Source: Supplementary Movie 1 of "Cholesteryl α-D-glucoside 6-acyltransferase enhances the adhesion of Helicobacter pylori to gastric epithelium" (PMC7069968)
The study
The authors study a bacterial enzyme that adds an acyl chain to cholesteryl glucoside, and test what it, its lipid products and bacterial outer membrane vesicles (OMVs) do to cultured human gastric cells.

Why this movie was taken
To follow living AGS cells (human gastric epithelial line) exposed to OMVs, here understood to be from H. pylori strain 26695. By the methods, cells were pretreated with methyl-β-cyclodextrin, labelled for 10 min with Alexa Fluor 594 cholera toxin subunit B (red; binds the ganglioside GM1, used as a lipid raft marker), washed, then given 200 µg of OMVs labelled with BODIPY FL-vancomycin (green) at 37 °C for 8 h. Serial confocal optical sections were taken with a 100x lens every 5 min. No clock or scale bar is visible in the two frames checked. It is unsure whether the file shows one continuous field or several clips, and whether a no-OMV control is included.

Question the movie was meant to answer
Does the distribution of the red membrane label change over time in cells given OMVs, and, if so, how does this relate to where the green OMVs are?

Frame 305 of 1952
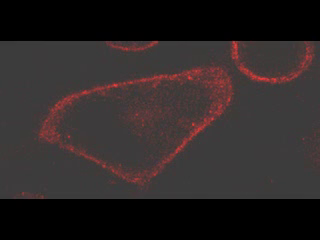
This AGS gastric epithelial cell, labelled but given no OMVs (its title card reads "Cell only"), still carries most of its toxin label in the plasma membrane, spread around the whole periphery rather than gathered into large platforms. Cholera toxin B, which is pentavalent and binds up to five GM1 molecules, traces an almost unbroken rim here and on the rounder neighbours. GM1 normally associates with cholesterol and sphingolipids in small, short-lived raft domains, generally below the resolution of light microscopy, so an even rim does not mean rafts are absent. Methyl-β-cyclodextrin pretreatment should have withdrawn cholesterol and weakened this ordering.

This is the start of the control, so the lack of OMV signal is expected. The movie's opening title announces OMV-induced raft clustering, which is the authors' reading; this clip shows what the label does unaided. "Toxin–GM1" is shorthand, because in other cells the B subunit also binds fucosylated Lewis X glycoproteins (PMC5825173).

The label broadens at the cell's blunt ends, probably where sloping or folded membrane is cut obliquely, so this need not be raft clustering. A few puncta just inside the rim and a faint central haze beside a dark, probably nuclear, region suggest some toxin–GM1 has already been endocytosed, although membrane above or below the section could contribute. Toxin cross-linking and uptake could therefore redistribute label without OMVs.

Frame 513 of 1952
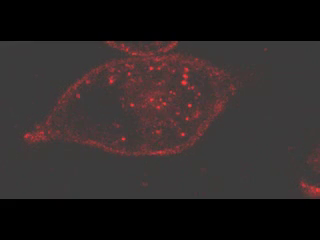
The AGS cell is moving GM1-bound toxin from its plasma membrane into endosomes. Small puncta first accumulate just beneath the membrane, then become more numerous and brighter and occupy deeper cytoplasm, including the haze beside the dark, probable nucleus. Meanwhile the rim grows fainter and patchier, losing about a quarter of its label while the interior gains more than half. Total label in the section does not fall, so bleaching explains little of the rim's dimming. This order strengthens the earlier suggestion of uptake. In other cells, toxin–GM1 passes through early endosomes to the Golgi (PMC8402489), so the juxtanuclear haze may include Golgi or recycling membrane, though no organelle marker confirms this.

The cell also remodels: its lower corner rounds up and one end narrows into a labelled tail, probably through actomyosin contraction and changing adhesion. The rim brightens temporarily at the rounding corner, which could be folded membrane as easily as gathered rafts.

Because this cell received no OMVs, the redistribution is the label's own behaviour, ordinary uptake of cross-linking toxin, and the later conditions have to be judged against it.

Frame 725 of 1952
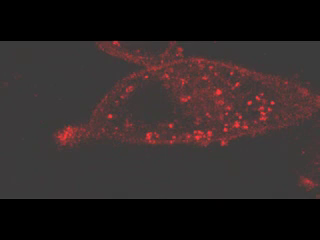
The AGS cell is now crawling, with its two ends doing different jobs. The end opposite the tail extends first into a long, tapering front, where the label is broad and diffuse, probably because thin, sloping membrane is being sectioned. Late in the interval the tail and dark nuclear region advance too, while neighbouring cells do not shift with them, so this is not simple drift. The tail ends in a bright knob, probably bunched membrane at a retracting, still-adherent rear rather than a raft platform. The haze lies ahead of the nucleus, as Golgi and recycling membranes often do in other migrating cells.

Toxin–GM1 compartments also become larger and gather in clusters, first along the lower cortex and later behind the front. Most lie inside the rim, which favours endosome clustering or fusion over surface rafts, although a few touch the edge. No vesicles were added here, so migration, a patchy rim and clustered toxin endosomes can all arise without OMVs.

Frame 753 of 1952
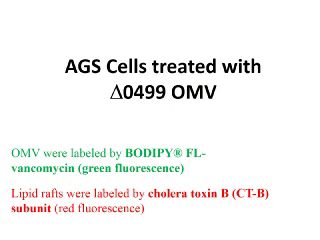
The system is not observed in this interval: the crawling AGS cell's clip has ended, and a title card introduces cells given Δ0499 OMVs. The next cells are therefore a new condition, not a later state of the same cell. The clip just ended was the "Cell only" control, so toxin–GM1 uptake, endosome clustering and migration are background behaviour.

Δ0499 probably denotes deletion of hp0499, which encodes the cholesteryl glucoside acyltransferase (PMC11057186), an enzyme that also cleaves phospholipids (PMC8549234). Its vesicles should then lack most acylated cholesteryl glucoside but keep unacylated glucoside, lipopolysaccharide and proteins. If the acyl chain is needed to gather rafts, GM1 should disperse and internalise much as before, even where vesicles bind. GM1 platforms beneath vesicles would implicate other components. Vancomycin binds peptidoglycan, so OMV signal will report vesicle material rather than lipid transfer.

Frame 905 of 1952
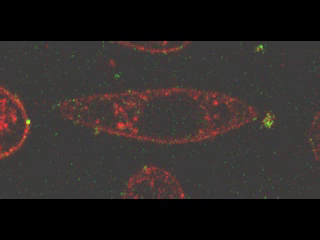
AGS cells given Δ0499 OMVs have vesicle material at their surfaces, yet GM1 has not gathered into large platforms around it. The spindle-shaped cell keeps a thin, nearly continuous toxin–GM1 rim, with small OMV spots along its edge and a clump just beyond one tip. A bright OMV focus sits on a rounder neighbour's membrane, but that rim continues on either side without an obvious wider GM1 patch. Overlap at this resolution shows proximity, not raft recruitment. The clump near the tip carries both labels, perhaps aggregated vesicles with shed membrane or toxin.

Toxin–GM1 also fills large puncta on both sides of the dark, probable nucleus, mostly without matching OMV signal, so vesicles need not accompany it into endosomes. Fine OMV-channel specks also cover the nucleus and empty medium, so isolated specks inside cells are not evidence of uptake.

The rim is about as even as in the cell given no OMVs. One time point fits weak raft gathering without the acyltransferase, but cannot establish it without wild-type OMVs.

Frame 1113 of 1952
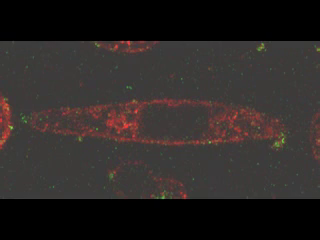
The AGS cell given Δ0499 OMVs is spreading along its long axis, and its GM1 still does not gather into platforms where vesicles sit. Its body and dark nuclear region narrow as both ends extend. One tip reaches the OMV clump that lay just beyond it, while the other lengthens mostly late, behind a patch of OMV specks. The clump shifts outward and to the side as the tip approaches, although an aggregate away from the cell stays put. It is therefore pushed by the tip or already held by thin membrane outside the section.

An OMV focus on the lower edge stays at the surface throughout and shifts toward the lengthening tip, as if bound to membrane or cortex. The toxin–GM1 rim beside it remains thin, so lasting contact with these vesicles is not enough for visible raft gathering. Toxin–GM1 endosomes remain on both sides of the nucleus, still largely without OMV signal.

The lower neighbour becomes bilobed with a fainter rim, and a persistent OMV cluster appears within its outline. This is denser than background specks and could be uptake, but vesicles on overlying membrane would look similar.

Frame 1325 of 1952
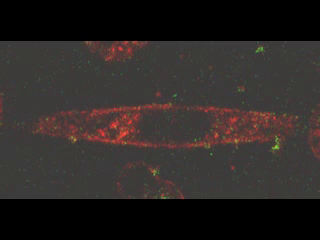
The AGS cell given Δ0499 OMVs settles into its stretched shape and keeps its GM1 dispersed despite prolonged vesicle contact. The nucleus stays put and the tip facing the OMV specks stops advancing, while the other tip extends modestly past the large OMV clump. The clump barely moves now, so it is probably anchored to the substrate or to an adherent part of the cell.

The smaller OMV focus stays on the lower edge and slides slightly outward late in the interval, although the nearby tip does not advance. Tip growth therefore does not explain its movement; cortical or membrane flow might. The toxin–GM1 rim beside it forms no broad patch. OMV spots overlapping label near that tip come and go, so they are not stable platforms.

Toxin–GM1 endosomes stay clustered beside the nucleus, consistent with continued retention in endosomal or Golgi membranes. A rounder neighbour that enters the section carries a few larger, brighter toxin–GM1 bodies, so cells given mutant OMVs can also concentrate toxin in large compartments. The lower neighbour's rim nearly vanishes and then returns, so its earlier fading was probably a change in the plane sectioned rather than GM1 loss.

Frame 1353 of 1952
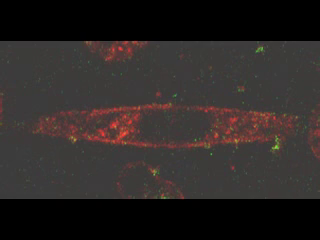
The AGS cell given Δ0499 OMVs shows no detectable change: its rim, endosomes and even the single OMV specks stay in place. Free vesicles in medium should jitter between real time points, so this is probably one time point held on screen, not evidence that membrane traffic has stopped.

The held view sums up this condition so far. GM1 remains spread along a thin rim and in clusters on both sides of the nucleus, while the largest OMV clump, near one tip, has no matching GM1 platform. A few small spots along the lower edge and among the endosomes of that half carry both labels. These could be bound or internalised vesicles, but chance overlap with the many specks is as likely. Whether the acyltransferase matters still depends on seeing cells given wild-type OMVs.

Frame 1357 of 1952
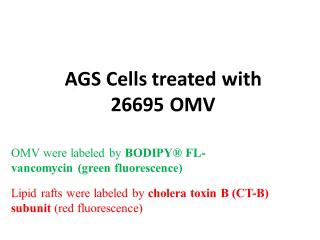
No cell is observed here: the Δ0499 clip has ended and a title card introduces AGS cells given OMVs from strain 26695, presumably the wild-type parent. The movie therefore now has the comparison that was missing: a cell-only control, mutant OMVs and 26695 OMVs, each shown in different cells.

In other work, H. pylori takes cholesterol from its host, glucosylates it and then acylates part of it. Vesicles from 26695 should carry that acylated glucoside, whose extra chain could insert into host membrane and help ordered domains coalesce, perhaps offsetting the methyl-β-cyclodextrin treatment. They can also carry the enzymes that make it, and so might acylate host lipids in place (PMC11057186). If so, GM1 should gather into lasting patches on the cell rim, near OMVs or spreading from them. Clusters beside the nucleus would be weaker evidence, because toxin–GM1 endosomes formed in both earlier clips. More vesicle binding alone could also increase overlap, so the amount of bound OMV matters.

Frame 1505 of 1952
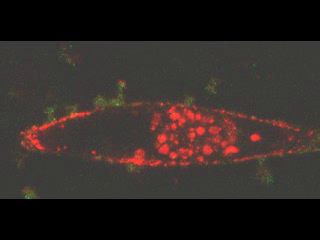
The AGS cell given 26695 OMVs has vesicle aggregates attached at several points along its outer surface, and its GM1 rim is beaded and uneven, patchier than the thin rim of the Δ0499-treated cell. This is a different cell, already far brighter with toxin label at its first view, so the difference cannot yet be read as a change over time.

The brightest GM1 on the lower edge lies directly inside an OMV aggregate, as raft gathering would predict, but much of that thickness is a round toxin-bearing body pressed against the membrane. The largest aggregate, on the opposite edge, sits over weak rim, and the thickened blunt tip could be folded membrane. Vesicle contact alone therefore does not predict where GM1 concentrates, unless transferred lipid spreads away from the contact site.

Large, round toxin–GM1 compartments already crowd the cytoplasm on one side of the dark, probable nucleus, with little OMV signal. They are probably enlarged endosomes, formed before this clip begins. VacA, carried by OMVs in other work (PMC8069053), could contribute, but toxin uptake occurred in both earlier clips. Some aggregates away from the cell also carry toxin label, so overlap there is not host raft recruitment.

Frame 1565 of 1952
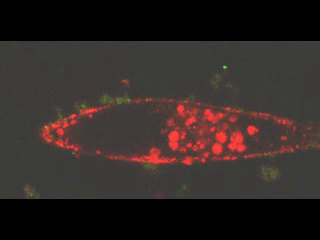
The AGS cell given 26695 OMVs is pulling its blunt end inward, while its nuclear region and endosomes shift toward the narrow end. Aggregates away from the cell move much less, so this is probably contraction and migration rather than drift.

The thick GM1 patch on the lower edge and the OMV aggregate outside it travel together, suggesting both are tied to the same piece of membrane or cortex. The patch persists and now runs farther along the edge, as raft coalescence would predict. However, a round toxin-bearing body pressed against it could be an endosome adding to its thickness. The largest aggregate, on the opposite edge, behaves differently: it advances far less than the cell beneath it, so the membrane slides past. Its thin rim therefore does not show that a stable contact fails to gather GM1, because that contact is not stable.

Round toxin puncta now line the inside of the retracting tip, probably membrane taken up there. Near the nucleus, large compartments look fuller and more grouped, consistent with clustering or fusion, and still show little OMV signal.

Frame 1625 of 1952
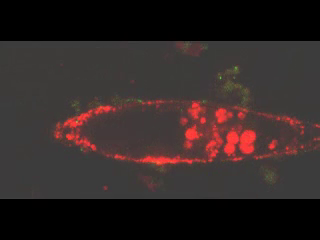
The AGS cell given 26695 OMVs keeps its GM1 patch on the lower edge while the blunt end and nuclear region continue toward the narrow end. The round body pressed against this patch has gone, yet the membrane stays thick and bright, so that body cannot explain the continuing enrichment, though fusion could have delivered label to it. The adjoining OMV aggregate shrinks in this section without loss of the patch, as expected if transferred lipid stabilised a raft domain, but equally if the membrane is folded there.

On the opposite edge, attached OMV material thins along the rim, and a vesicle-rich strand reaches the membrane farther along; both sites still have little GM1. A thickened, beaded stretch develops nearer the retracting tip beside OMVs, where gathered GM1, membrane folding and subcortical endosomes are hard to separate.

Inside, the central haze and many small toxin–GM1 puncta give way to fewer, larger bodies, strengthening the case for endosome fusion, still without obvious OMV cargo.

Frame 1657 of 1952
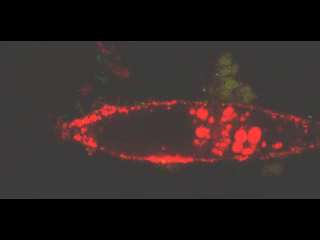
The AGS cell given 26695 OMVs keeps its GM1-rich patch as its trailing tip, nuclear region and endosomes move farther toward the narrow end. The lower-edge patch and its shrunken OMV aggregate shift by a similar amount, supporting attachment to the same membrane or cortex, and the patch looks slightly longer. These changes arrive in one step between displayed time points, so their order is unresolved.

Over the nucleus, the opposite rim is now more strongly beaded with GM1, while the OMV material that lined it has mostly gone. This could be lipid transfer followed by vesicle loss, but a changed section would look similar. Nearby, the vesicle-rich strand broadens into a mass against the membrane, yet GM1 beneath it stays thin, so vesicle load still does not predict enrichment.

Two large touching endosomes now appear as separate bodies of unequal size, so contact does not always mean fusion, and my earlier case for fusion was too strong.

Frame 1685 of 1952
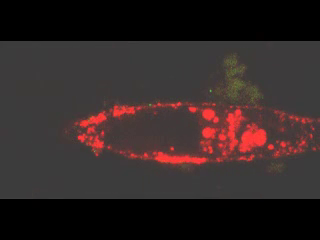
The AGS cell given 26695 OMVs keeps its GM1-rich patch on the lower edge, where the label is now thicker, more continuous and longer. The patch's rear edge keeps pace with the nucleus and large endosomes, while its front edge and the fading OMV aggregate beside it move about twice as far toward the narrow end. The patch is therefore spreading forward, probably by added GM1 or by cortical or membrane flow that also carries the vesicles. Growth despite dwindling vesicle signal fits a transferred lipid stabilising the domain, but a membrane fold could also persist and lengthen. The vesicle mass on the opposite edge moves with the cell body, yet its adjoining GM1 stays thin and broken. Loss of the aggregates near the trailing tip could be detachment or a changed section.

The rim near that tip resolves into separate thick GM1 clumps, possibly domains or subcortical endosomes. The two large endosomes now share one outline, and smaller ones form a column, consistent with clustering, overlap or fusion. More small puncta occupy the narrow end, so toxin–GM1 is not all held in large compartments.

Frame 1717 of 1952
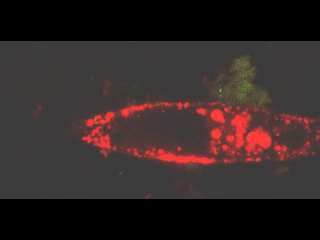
The AGS cell given 26695 OMVs is gathering GM1 along more of its edge. The lower patch lengthens, mainly toward the narrow end, while only a faint OMV remnant lies beside it. On the opposite edge, one of the blocky clumps near the trailing tip becomes a smoother, longer band following the rim over the nucleus. That favours enrichment in the membrane over a row of subcortical endosomes there, although a round body remains at its rear end and unfolding or a changed section could also reshape it. Little OMV signal lies beside the band, so any raft-promoting lipid must have spread or outlasted its vesicles.

The large OMV mass still has thin GM1 beneath it and moves with the cell. Other aggregates shift similarly, so some of this displacement may be drift. Inside, the endosome column thickens and moves closer to the large pair, consistent with continued clustering. Faint toxin-labelled fragments appear outside the cell, perhaps shed membrane or material entering the section.

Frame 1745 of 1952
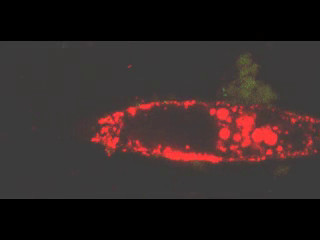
The AGS cell given 26695 OMVs keeps one lasting GM1-rich region, on the lower edge, while its second band proves less stable. The lower patch is thicker but hardly longer, and travels with the nucleus beside a faint OMV remnant. Behind it, the previously thin rim becomes beaded. Persistence of the patch fits a stabilised raft domain, although folding of compressed membrane could also thicken it. Over the nucleus, the smooth band breaks back into short clumps and beads, so gathering there is temporary or partly a row of subcortical endosomes. Membrane beneath the large OMV mass remains thin and broken.

The trailing tip advances about as far as the nucleus, so this part of the cell moves as a unit with little sign of shortening. The large OMV mass moves only about half as far, and a faint aggregate beyond the lower edge barely moves. Drift alone is therefore an unlikely cause, and the mass's hold on the membrane may be loose.

The large endosomal pair again shows two rounded lobes, favouring docking or overlap over completed fusion, while a smaller body moves against another large endosome. Most outside toxin-labelled fragments disappear, so they were probably mobile debris.

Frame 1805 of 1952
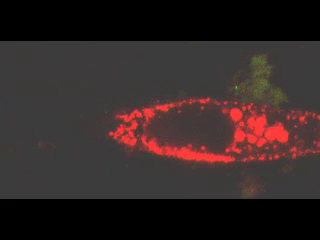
The AGS cell given 26695 OMVs is extending its GM1-rich region along the lower edge, now toward the trailing tip. Beaded membrane behind the patch first condenses into a separate thick clump, which then joins it in a nearly continuous band under most of the nucleus, lengthening it by about two-thirds. Joining of neighbouring patches fits raft coalescence. Strong compression of this edge is less likely, because the trailing tip and nuclear front advance about as far as the patch's front end. However, the rear of the dark nuclear outline advances more, as label fills the space behind it, so subcortical endosomes or a section that now cuts more sloping membrane could also build the new stretch.

The OMV remnant beside the patch has almost vanished, so continuing vesicle contact is not needed, though lipid or enzyme already transferred could still act. A diffuse aggregate carrying both labels appears outside this edge midway, after the clump's first beads, and shrinks back. The opposite rim partly smooths again near the rear, while membrane beneath the large OMV mass stays thin and beaded.

Large toxin–GM1 endosomes pack closer together ahead of the nucleus, but several keep separate outlines, favouring crowding over wholesale fusion.

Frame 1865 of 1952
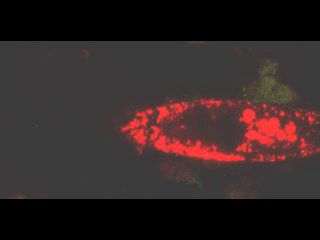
The AGS cell given 26695 OMVs keeps its GM1-rich band beneath the nucleus while continuing toward its narrow end. The band, nuclear front and trailing tip advance by roughly similar amounts, and the band thickens toward the rear without lengthening, so the edge is not visibly being compressed lengthwise. The main change is at the rear of the nucleus, where the dark outline loses about a third of its area as toxin label fills in from behind. The section may be cutting nearer the top or bottom of the nucleus, or endosomes may be crowding around it. Either would also thicken the adjoining band, whose new lumps face the cytoplasm, so persistence still fits a stabilised raft domain but the thickening does not add to that case.

The opposite rim breaks from a smooth band into clumps again, so only the lower edge shows lasting enrichment. The large OMV mass travels with the cell, yet GM1 beneath it stays thin. A diffuse aggregate carrying both labels appears late outside the lower edge, after the band had formed.

Ahead of the nucleus, toxin–GM1 endosomes pack into a tighter group with several lobes still distinct, again favouring crowding over complete fusion.

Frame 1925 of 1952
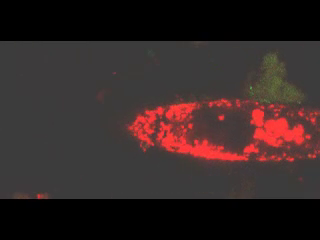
The AGS cell given 26695 OMVs keeps a GM1-rich band along its lower edge, but the band's rear now breaks into lumps that spread inward. That supports the caution that endosomes beneath the membrane contributed to the thickening there; only the smoother part under the nucleus still looks like a lasting, possibly raft-stabilised domain. The nucleus and large endosomes advance slightly more than the band's front end, a difference too small to show that the band slips.

Toxin–GM1 also fills the space behind the nucleus, a wedge thickens on the opposite rim there, and a punctum brightens within the nuclear outline, which shrinks a little further. Together these suggest vesicles crowding around the nucleus, or a section that now cuts more membrane above or below it. Much of this label is at the top of the display range, so separate compartments may look merged.

The large OMV mass moves with the cell almost as far as the nucleus does, as expected if it is attached, yet GM1 beneath it stays thin. The same section therefore does not thicken every stretch of rim. The diffuse aggregate outside the lower edge compacts, then disappears, without loss of the band.

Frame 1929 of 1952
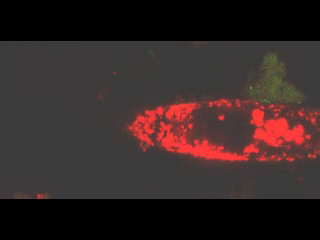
The AGS cell given 26695 OMVs shows no detectable change: its GM1-rich lower edge, packed endosomes and attached OMV mass all stay in place. Even isolated specks in the medium do not move, so this is probably one time point held on screen, not a halt in membrane traffic.

The held view sums up this condition. GM1 is concentrated along one edge, where OMV signal is now nearly absent, while membrane under the large OMV mass stays thin and broken. Gathering therefore does not track current vesicle contact, although lipid or enzyme transferred earlier could still act. Much of the toxin–GM1 is in large compartments ahead of the nucleus and in crowded label behind it, so endocytic redistribution is at least as prominent as the surface band. Neither the cell given no OMVs nor the Δ0499-treated cell formed such a band, which fits a role for the acyltransferase. However, one featured cell per condition, with differing vesicle load and a 26695 cell already brighter and richer in large endosomes at its first view, cannot establish it.

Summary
Toxin-labelled GM1 in AGS cells is distributed between the plasma membrane and endosomes, while bound OMVs could add bacterial lipid to the surface. Each clip shows a different cell at 15 distinct time points without a clock, so frame numbers only order events within each clip. In the cell-only control, the rim starts nearly continuous (frame 305). The cell then moves toxin–GM1 into puncta (by 513), and crawls while these cluster (by 725). The Δ0499-OMV cell stretches between two tips. Its rim stays thin despite attached vesicles, and its GM1 compartments flank the nucleus (905–1353). The 26695-OMV cell already has a patchy rim and many large toxin–GM1 bodies at its first view (1505). A GM1 patch beside an OMV aggregate nearly doubles in length as the aggregate fades (1565–1717), joins a neighbouring patch (1805), then becomes lumpy at its rear (1925–1929). Meanwhile, the cell moves toward its narrow end, and large toxin–GM1 bodies crowd ahead of the nucleus.

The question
Partly. Membrane label does redistribute in the 26695-treated cell: the lower-edge patch beside OMVs becomes a long band that persists (1565–1929). Neither the control nor the Δ0499-treated cell forms one. The best evidence is the early lengthening (1565–1717), when the nuclear outline keeps its length and the rear of the cell does not shorten. Later growth is weaker evidence: from 1745 the dark nuclear outline shortens by about 40% as label fills in behind it, so a changed section or crowded endosomes could thicken the band. This fits acylated glucoside promoting raft coalescence, as purified acylated glucosides do in AGS cells (PMC11057186). However, GM1 does not track current OMV position: the band outlasts its neighbouring OMVs, while rim beneath the largest OMV mass stays thin (1657–1929). Earlier transfer of lipid or enzyme could explain this but is not shown. Endocytosis occurs without OMVs (513–725), and label in the section also rises by about half in the control. One featured cell per condition, unequal vesicle load, a brighter 26695 cell from the start and growing saturation prevent a causal conclusion.

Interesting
First, the 26695-treated cell accumulates large toxin–GM1 bodies with little OMV signal (1505–1929). They look filled, whereas VacA vacuoles are typically hollow, so they may be multivesicular endosomes, tight clusters or undegraded lysosomal compartments; in other work acylated glucoside reduces lysosome formation in AGS cells (PMC8549234). A neighbour given Δ0499 OMVs also has a few smaller bright bodies (1145–1293), so they are not unique to 26695. Their crowding is clear; their identity is not, since saturation could hide a hollow centre. Unsaturated imaging with Rab5, Rab7 and LAMP1, electron microscopy and vacA-mutant OMVs would test this.

Second, OMV aggregates away from cells carry toxin label, although unbound toxin was washed out before OMVs were added. Bleed-through is unlikely in the 26695 clip, because bright vesicle-only specks show no toxin signal. Aggregates might capture shed membrane or released toxin; in other work cholera toxin binds protein-linked Lewis X (PMC5825173), and H. pylori lipopolysaccharide can carry Lewis antigens, though binding to that form is untested here. Confidence is moderate for the overlap, low for its cause. Adding toxin to OMVs without cells, with and without Lewis antigens, would help.

Third, an OMV focus slides along the Δ0499-treated cell's edge even when the nearby tip stalls (1113–1325), suggesting coupling to cortical flow. Confidence is moderate for movement, low for mechanism. Tracking OMVs with labelled actin, with and without blebbistatin, would test it.

